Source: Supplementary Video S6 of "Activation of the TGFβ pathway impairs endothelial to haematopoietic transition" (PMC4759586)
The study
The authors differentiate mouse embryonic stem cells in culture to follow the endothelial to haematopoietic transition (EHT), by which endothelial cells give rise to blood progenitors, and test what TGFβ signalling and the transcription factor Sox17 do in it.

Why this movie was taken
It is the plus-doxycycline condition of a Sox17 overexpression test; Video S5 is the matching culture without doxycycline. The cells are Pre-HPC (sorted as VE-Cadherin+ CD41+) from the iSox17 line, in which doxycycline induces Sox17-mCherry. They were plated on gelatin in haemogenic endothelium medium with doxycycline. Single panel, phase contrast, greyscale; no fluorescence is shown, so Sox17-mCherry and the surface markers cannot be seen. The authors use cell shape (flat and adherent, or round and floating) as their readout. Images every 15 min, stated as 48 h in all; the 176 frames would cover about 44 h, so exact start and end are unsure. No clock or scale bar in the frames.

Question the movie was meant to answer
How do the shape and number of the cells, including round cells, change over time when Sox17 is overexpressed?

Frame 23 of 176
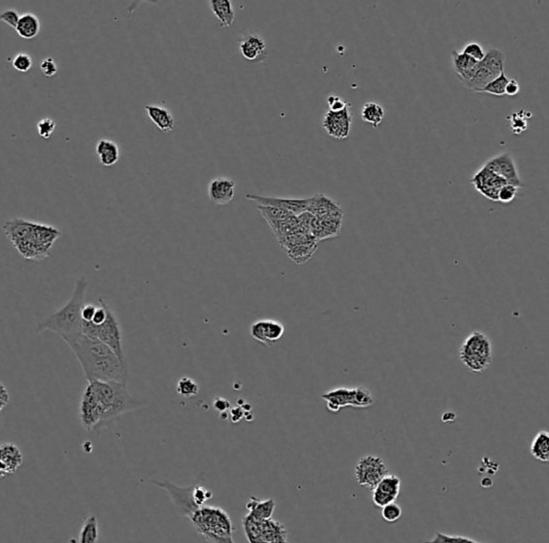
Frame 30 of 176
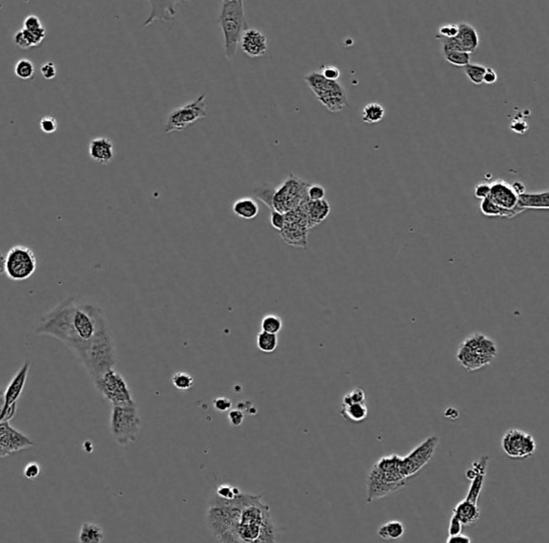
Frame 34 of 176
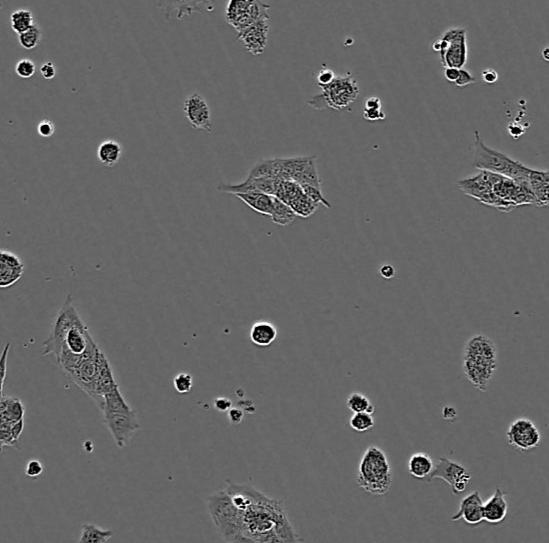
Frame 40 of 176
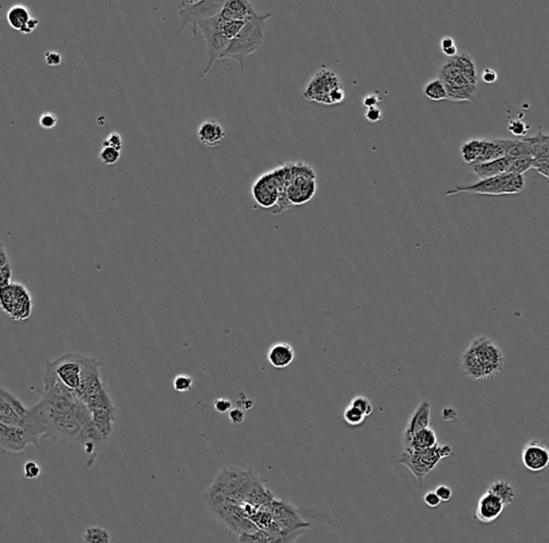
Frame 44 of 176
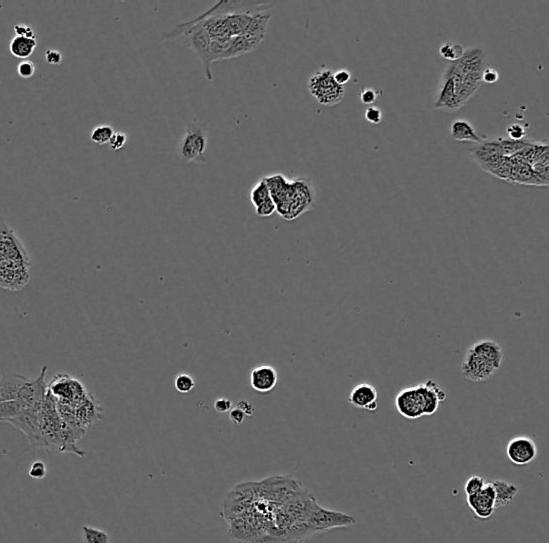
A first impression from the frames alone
A small island pulses between flat and round, then stays spread once islands merge. The central island is flat at frame 11, lobed at 16, flat at 21 to 26, bulging at 30, flat at 34, contracted from 40 to 55, spread at 58 to 61, and contracted at 64 and 71 to 76. From about frame 86, as it nears and meets the left-edge group, its margin stays flat. A threshold in island size or contact number could stabilise adhesion. Slow build-up of induced Sox17 could do the same. If pulsing depends on size, the round or flat readout partly reports local cell density rather than fate.

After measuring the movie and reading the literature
Small cell islands round up and re-flatten reversibly
A small group of endothelial-like cells balls up for about four hours and flattens again, irregularly and before it touches its neighbours, and a similar reversal is seen in one island of a culture with no Sox17 induction.

The first reader saw a small island "pulse" between flat and round and then stay flat once it merged. The test this idea most needs, large against small isolated islands at the same late time, cannot be run: nothing large stays isolated late. The size test that could be run went against a threshold.

The shape changes themselves are real. The central island is flat at frames 11-12 and 22, briefly raised at 16 and 30-31, and gathers into one smooth, bright-rimmed ball for about four hours around frames 40-56. Its footprint falls from 5,798 px to 2,335 px and its phase texture roughly doubles. It then re-spreads. No drift, splice or focus fault explains this.

Two parts of the description fail. There is no detectable rhythm (p about 0.4 against correlated noise). And merging did not start the flattening: the island covered 5,800-7,200 px by frames 76-84 with a gap of 26-70 px, and contact came at 85-88. After contact the margin stays flat, yet a raised mass remains inside until about frame 106.

Is Sox17 the cause? A complete flat-ball-flat return was measured in two islands, this one and one of two followed in S1, which had no doxycycline. So induced Sox17 is not required in at least one island. A third unit, in S3, does the same by eye, but it may be one cell, and its TGFb2 treatment itself raises Sox17. The matched control S5 showed no sustained ball, and compact objects were commoner with doxycycline (46 of 549 against 7 of 307 component-frames). One island supplies 12 of those 46, and several are doublets or debris. A Sox17 effect on cohesion is plausible from the literature and untested here.

Does contact flatten groups? Two of three followed units flattened after touching a spread neighbour, one of them only partly; the central island flattened first. One late unit is round at frames 132-148 beside a flat sheet, which argues against clock time alone, but it later fragments and may have been dying. Size, contact and time rise together as cover goes from 19% to 64%, so they are not separated. Contractility and adhesion are inferred.

The paper counts round cells; its curve with doxycycline dips to about 18 h and then rises. I found no mention of reversible group rounding in it. Its conclusion also rests on flow cytometry and is not threatened. What remains is a modest caution: early round groups can go flat again. Confining islands of set size, with and without doxycycline, would decide the rest.

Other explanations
1. Induced Sox17 build-up flattens the island (about 20%). For: flat sheets dominate late; Cdh5 and Col4a2 rise with dox; no sustained ball was found in matched S5. Against: 1 S1 island switches with no dox. S3 is not a Sox17-free control, because it had TGFb2, which the paper reports raises Sox17. Sox17-mCherry cannot be seen.
2. Sox17 raises cell-cell cohesion and favours balls (about 15%). For: compact-object detections 46 of 549 component-frames in S6 against 7 of 307 in S5 (8.4% vs 2.3%); a review says Sox17 binds VE-cadherin and ESAM promoters, which support cluster formation. Against: 12 of 46 come from the one island, several others are doublets or debris, same absolute threshold on different backgrounds, one field each, and balls occur in S1.
3. Mitotic, dying or overlying cells (about 10%). For: bright doublets at f54-66, debris nearby, the late unit's death. Against: at f38-50 the whole group rounds as one body and then re-spreads.
4. Focus, drift or cropping artefact (<3%): neighbours unchanged at the same frames.

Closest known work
Nearest opened: PMC4759586 (source): same movie, shape as EHT readout; reversible rounding of a group not described in what I read.
PMC11593047 (opened at passages; review): Sox17 binds VE-cadherin and ESAM promoters; their knock-down lowers cluster formation. Differs: aortic cluster cells on stroma, no reversible spreading.
Abstracts only, not opened: PMC8514103 (HRAS turns a confined monolayer into a 3D aggregate through tension); PMC3203941 (suspended keratinocyte sheets contract); PMC12442610 and PMC11908352 (active wetting of carcinoma spheroids); PMC6490701 (EHT review: rounding and loss of junctions).
Left as new: only the description of reversible group rounding in this EHT culture (2 measured islands). Eight searches of titles and abstracts found no such report, which does not exclude one.

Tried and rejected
Period test: not above AR(1) noise, little power. Size-binned fluctuation: no threshold, area trend opposite. S6/S5 compact objects: suggestive only; absolute threshold on movies of different background (median SD 1.66 vs 2.11). S1 tracks after f64 and S3 tracks outside about f56-62 merged with neighbours and were not used, so the S3 case is by eye. Late-unit track valid only at f132-138. Cell counts not attempted: nuclei are not resolved in the balled state.

